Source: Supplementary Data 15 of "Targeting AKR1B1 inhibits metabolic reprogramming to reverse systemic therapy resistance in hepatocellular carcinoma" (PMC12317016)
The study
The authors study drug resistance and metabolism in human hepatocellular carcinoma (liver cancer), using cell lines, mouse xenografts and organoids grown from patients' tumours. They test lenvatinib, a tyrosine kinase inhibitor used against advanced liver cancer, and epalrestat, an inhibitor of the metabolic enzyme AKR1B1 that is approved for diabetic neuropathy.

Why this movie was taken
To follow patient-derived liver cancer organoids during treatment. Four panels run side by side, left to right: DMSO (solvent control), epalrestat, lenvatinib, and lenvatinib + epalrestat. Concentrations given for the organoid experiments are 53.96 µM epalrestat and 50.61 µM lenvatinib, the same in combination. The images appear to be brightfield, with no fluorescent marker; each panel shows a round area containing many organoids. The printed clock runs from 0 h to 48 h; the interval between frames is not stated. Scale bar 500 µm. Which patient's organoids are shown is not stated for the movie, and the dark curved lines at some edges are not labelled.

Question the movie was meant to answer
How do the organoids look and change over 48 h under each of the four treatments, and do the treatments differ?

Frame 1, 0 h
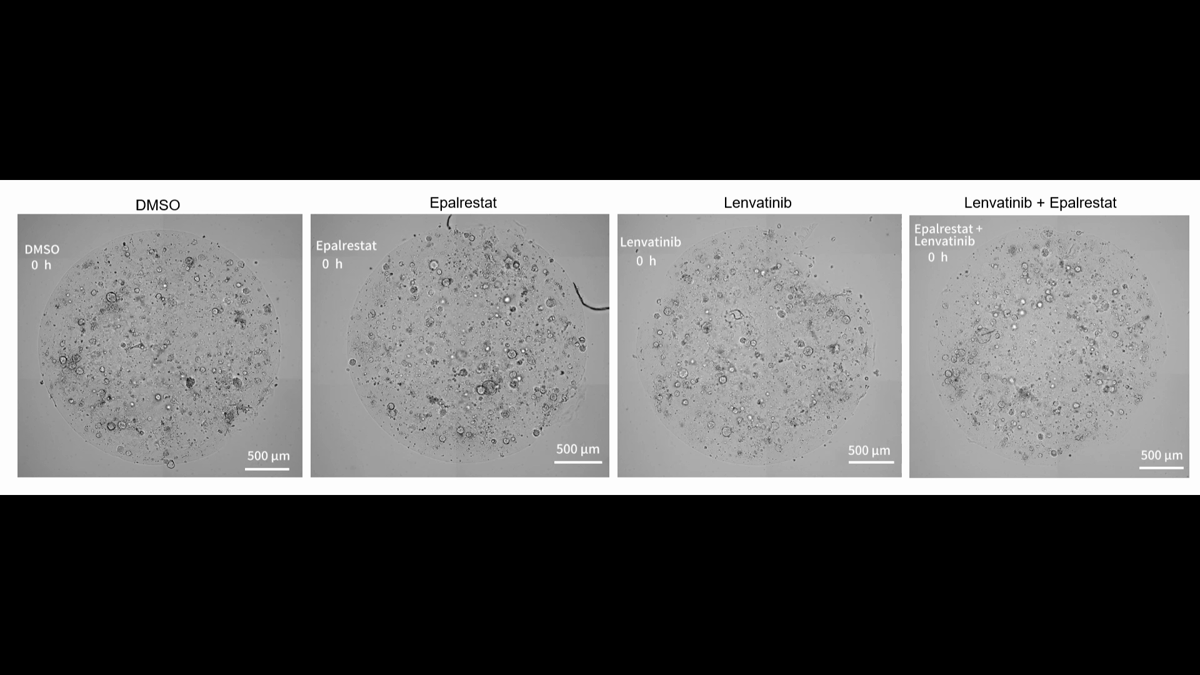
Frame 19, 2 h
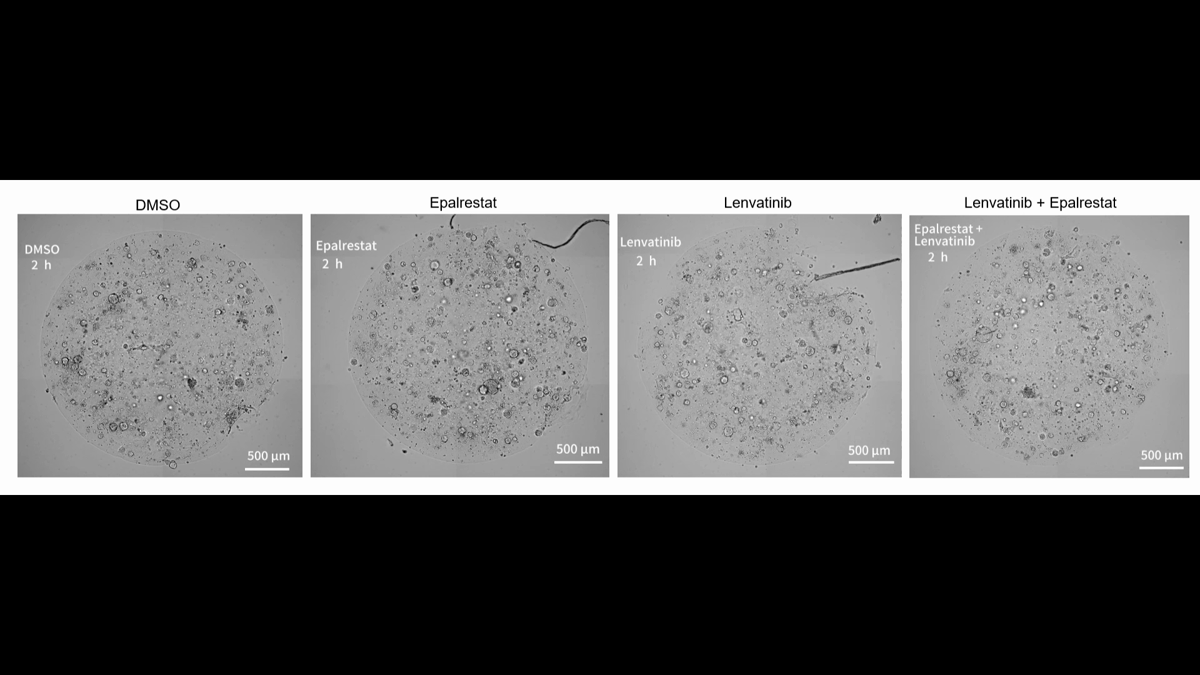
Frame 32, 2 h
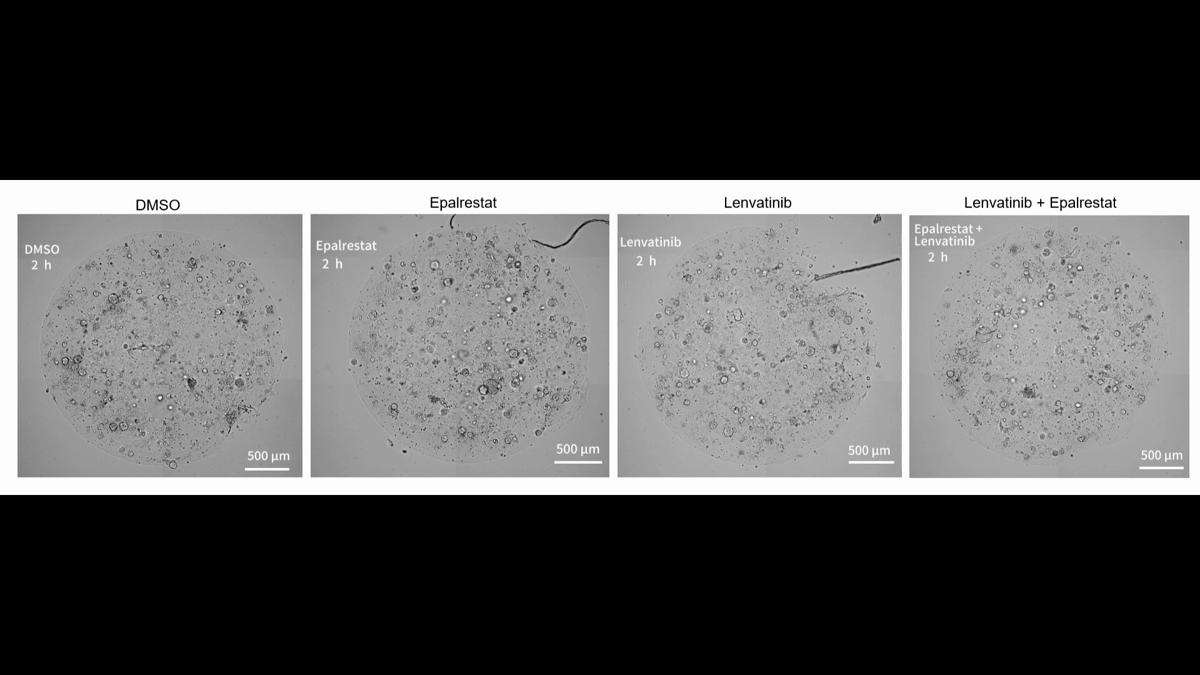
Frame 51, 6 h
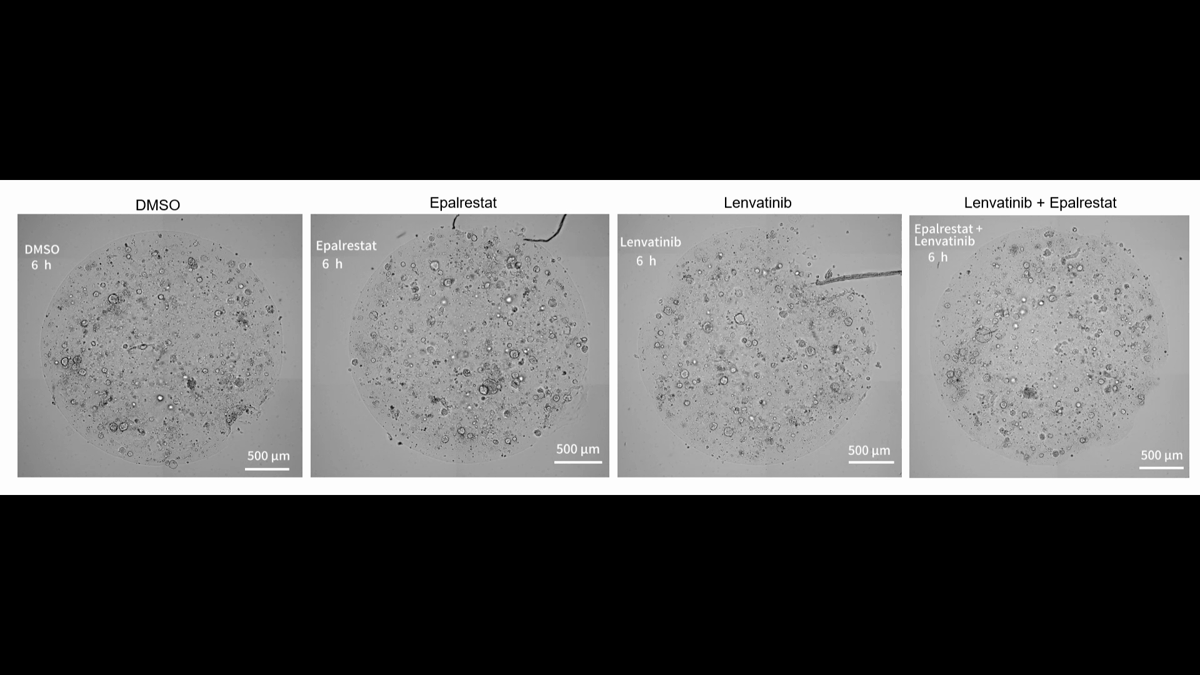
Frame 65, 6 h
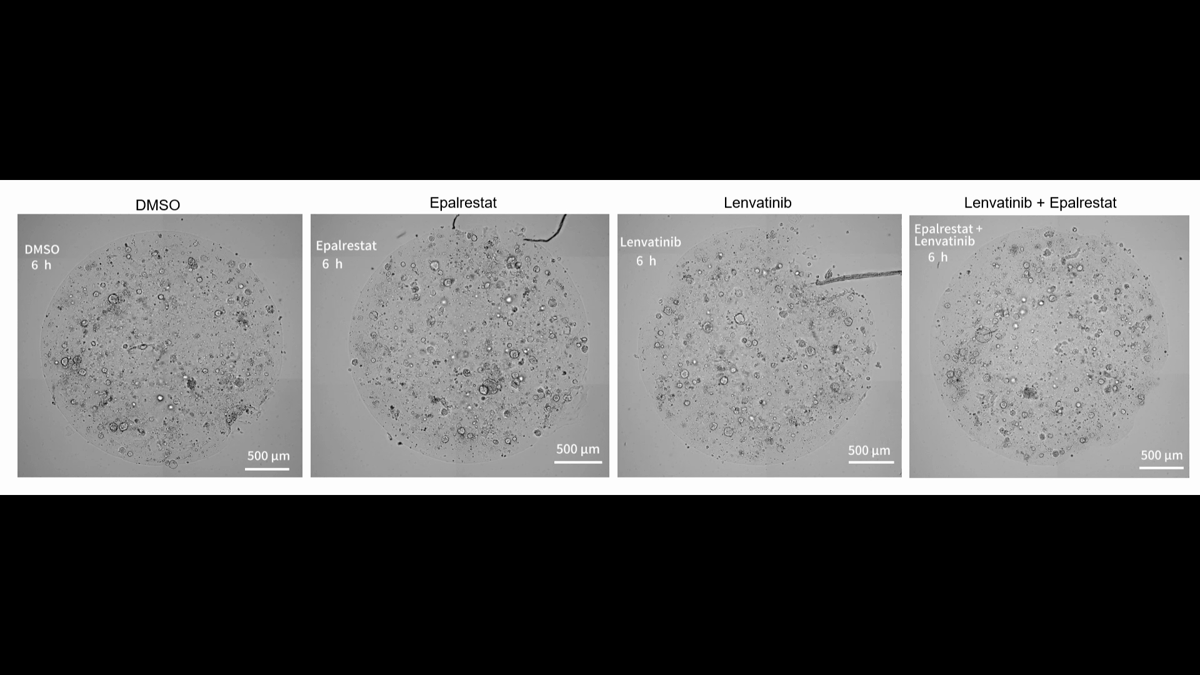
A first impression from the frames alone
One cyst unfolds, rounds, pales, borders an open space, and still leaves a small clear cyst at the end. Frames: it is folded at 0 h, open at 2 h, round at 12 h, pale at 14 h and two-compartment at 16-18 h. It adjoins a strand-framed space at 22-26 h that opens by 28 h. Small clear compartments remain at this site and look distinct from 32 h onward, while most lenvatinib-treated rings dull. Knowledge: hollow epithelial cysts in other systems can swell, rupture and reseal. Inference: this may be rupture with resealing of a remnant, so part of the wall still pumps under a drug dose that collapses others. The space may instead be a gel gap beside an independent cyst.

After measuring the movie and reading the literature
Drugged liver tumour cyst divides and stays partly open
In one lenvatinib-treated liver tumour organoid, a large hollow cyst broke up into smaller hollow compartments beside a separate clear gap, and one of these was still closed and somewhat larger at 48 h, when most other hollow rings in that culture had dulled or collapsed.

What cannot be decided comes first: without dye, a membrane marker, depth or finer timing, rupture, resealing, pumping and drug causation are untested, and everything below concerns one cyst.

In the lenvatinib well, one large hollow organoid has a clear history. The movie has 25 images at 2-h steps, and registration leaves at most 1.5 px of drift. The cyst starts folded, opens, rounds by 6 h, is briefly two-lobed at 8 h, rounds again at 10-12 h, pales at 14 h and is two rings at 16-20 h. By 24-26 h it is a cluster of compartments beside a wide clear space framed by strands, which break and retract by 30 h. One closed compartment remains at 48 h. Its area rises 1.9-fold from 30 h at five thresholds; by rim radius the rise is 1.4-1.6-fold. Lumens tracked in DMSO changed 0.51-1.43-fold (20 of 27) and in epalrestat 0.30-1.74-fold (12 of 23). Against simple inflation, the lumen dimmed from 29 to 14. The count of larger closed lumens fell from 7 to 1 with lenvatinib, 13 to 0 with the combination, and 11 to 9 in DMSO. A few small bright spots also persist, and none of the seven other lenvatinib lumens divided and left a similar remnant.

Rupture and resealing is the weaker part of the claim. An arc outlining the space is present from about 10 h beside an intact cyst, the second ring exists before anything opens, and summed lumen area at 26 h equals that at 12 h (42 and 41 px2). The space is as smooth as fluid but dimmer than most lumens. I favour partial deflation and division beside a failing gel cavity or strand frame. Against this, only 9 px2 of lumen is resolved at 22 h and 12 at 30 h, and the upper ring disappears just as the space clears, so a breach at 20-22 h remains possible.

The paper's Fig. 6h shows this cyst at 0 and 48 h without comment. Its live/dead panel shows weak green and blue at the matching place, too coarse to prove a living wall. Supplementary Fig. 50 could not be viewed. The nearest opened paper follows cholangiocarcinoma organoids under sorafenib for 48 h and notes that shrinkage may be deflation or death; another links leakiness to complex lumens. What remains is one suggestive time course, of modest interest.

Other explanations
(a) Partial rupture of the upper compartment into the space at 20-22 h, the lower compartment surviving without resealing: about 22%. For: both change in the same 2-h step. Against: the frame predates it; no discharge seen.
(b) True rupture then resealing of the same lumen (first reader): about 8%. For: resolved area is low at 22 h and the remnant is larger after 30 h. Against: no image shows an open wall that later closes; closed compartments already exist at 24-28 h.
(c) Late compartments are separate neighbouring cysts or vacuolated dying cells: about 12%. For: granular cells surround the remnant at 48 h (Fig. 6h); brightness falls. Against: rings traceable by position from 16 h; no clear ring near 730,323 at 0-14 h.
(d) Focus, drift or encoding artefact: about 3%. Against: drift at most 1.5 px, stable nearby sharpness from 30 to 48 h, and Fig. 6h shows the same start and end at higher resolution.

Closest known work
Nearest: PMC9688926 (passages opened), 48-h brightfield of cholangiocarcinoma organoids under sorafenib; it says shrinkage could be luminal deflation or cell death. Same kind of assay, same ambiguity; differs in tumour and drug, and no single-cyst subdivision appears in the passages read.
PMC12807866 (passages opened): pancreatic organoids; raised epithelial permeability lowers pressure and turns spherical lumens complex. Same direction of shape change; no drug killing, permeability measured.
PMC12238380 (passages opened): lumen number, fusion and collapse in MDCK, pancreatic and epiblast systems; mainly fusion towards one lumen.
PMC8272035 (passages opened): HepaRG canaliculi dilate, then constrict, with junction loss and death over 48 h of entacapone; canaliculi, not cysts.
PMC11269295 (passages opened): contractility drugs did not collapse established lumens in pancreatic cancer organoids.
Left as new: one time course of a hepatocellular carcinoma organoid under lenvatinib going from one lumen to several, with one remaining closed.

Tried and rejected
An intensity-blob detector failed on visible rings and was replaced by closed-rim segmentation, which itself misses this cyst at 0-4 h and most walls at 22 h. A stricter-solidity census missed the main remnant and counted label text, so it was relaxed and re-cropped; a tracked object at 875,452 was scale-bar text, and lenvatinib tracks with ratio 1.00 in a check are probably text too, so they are not used. I dropped my earlier wording that the remnant was the only survivor: a check shows other small bright spots. Supplementary Data 14 could not be opened as a movie. Searches for organoid rupture and resealing gave no closer match.

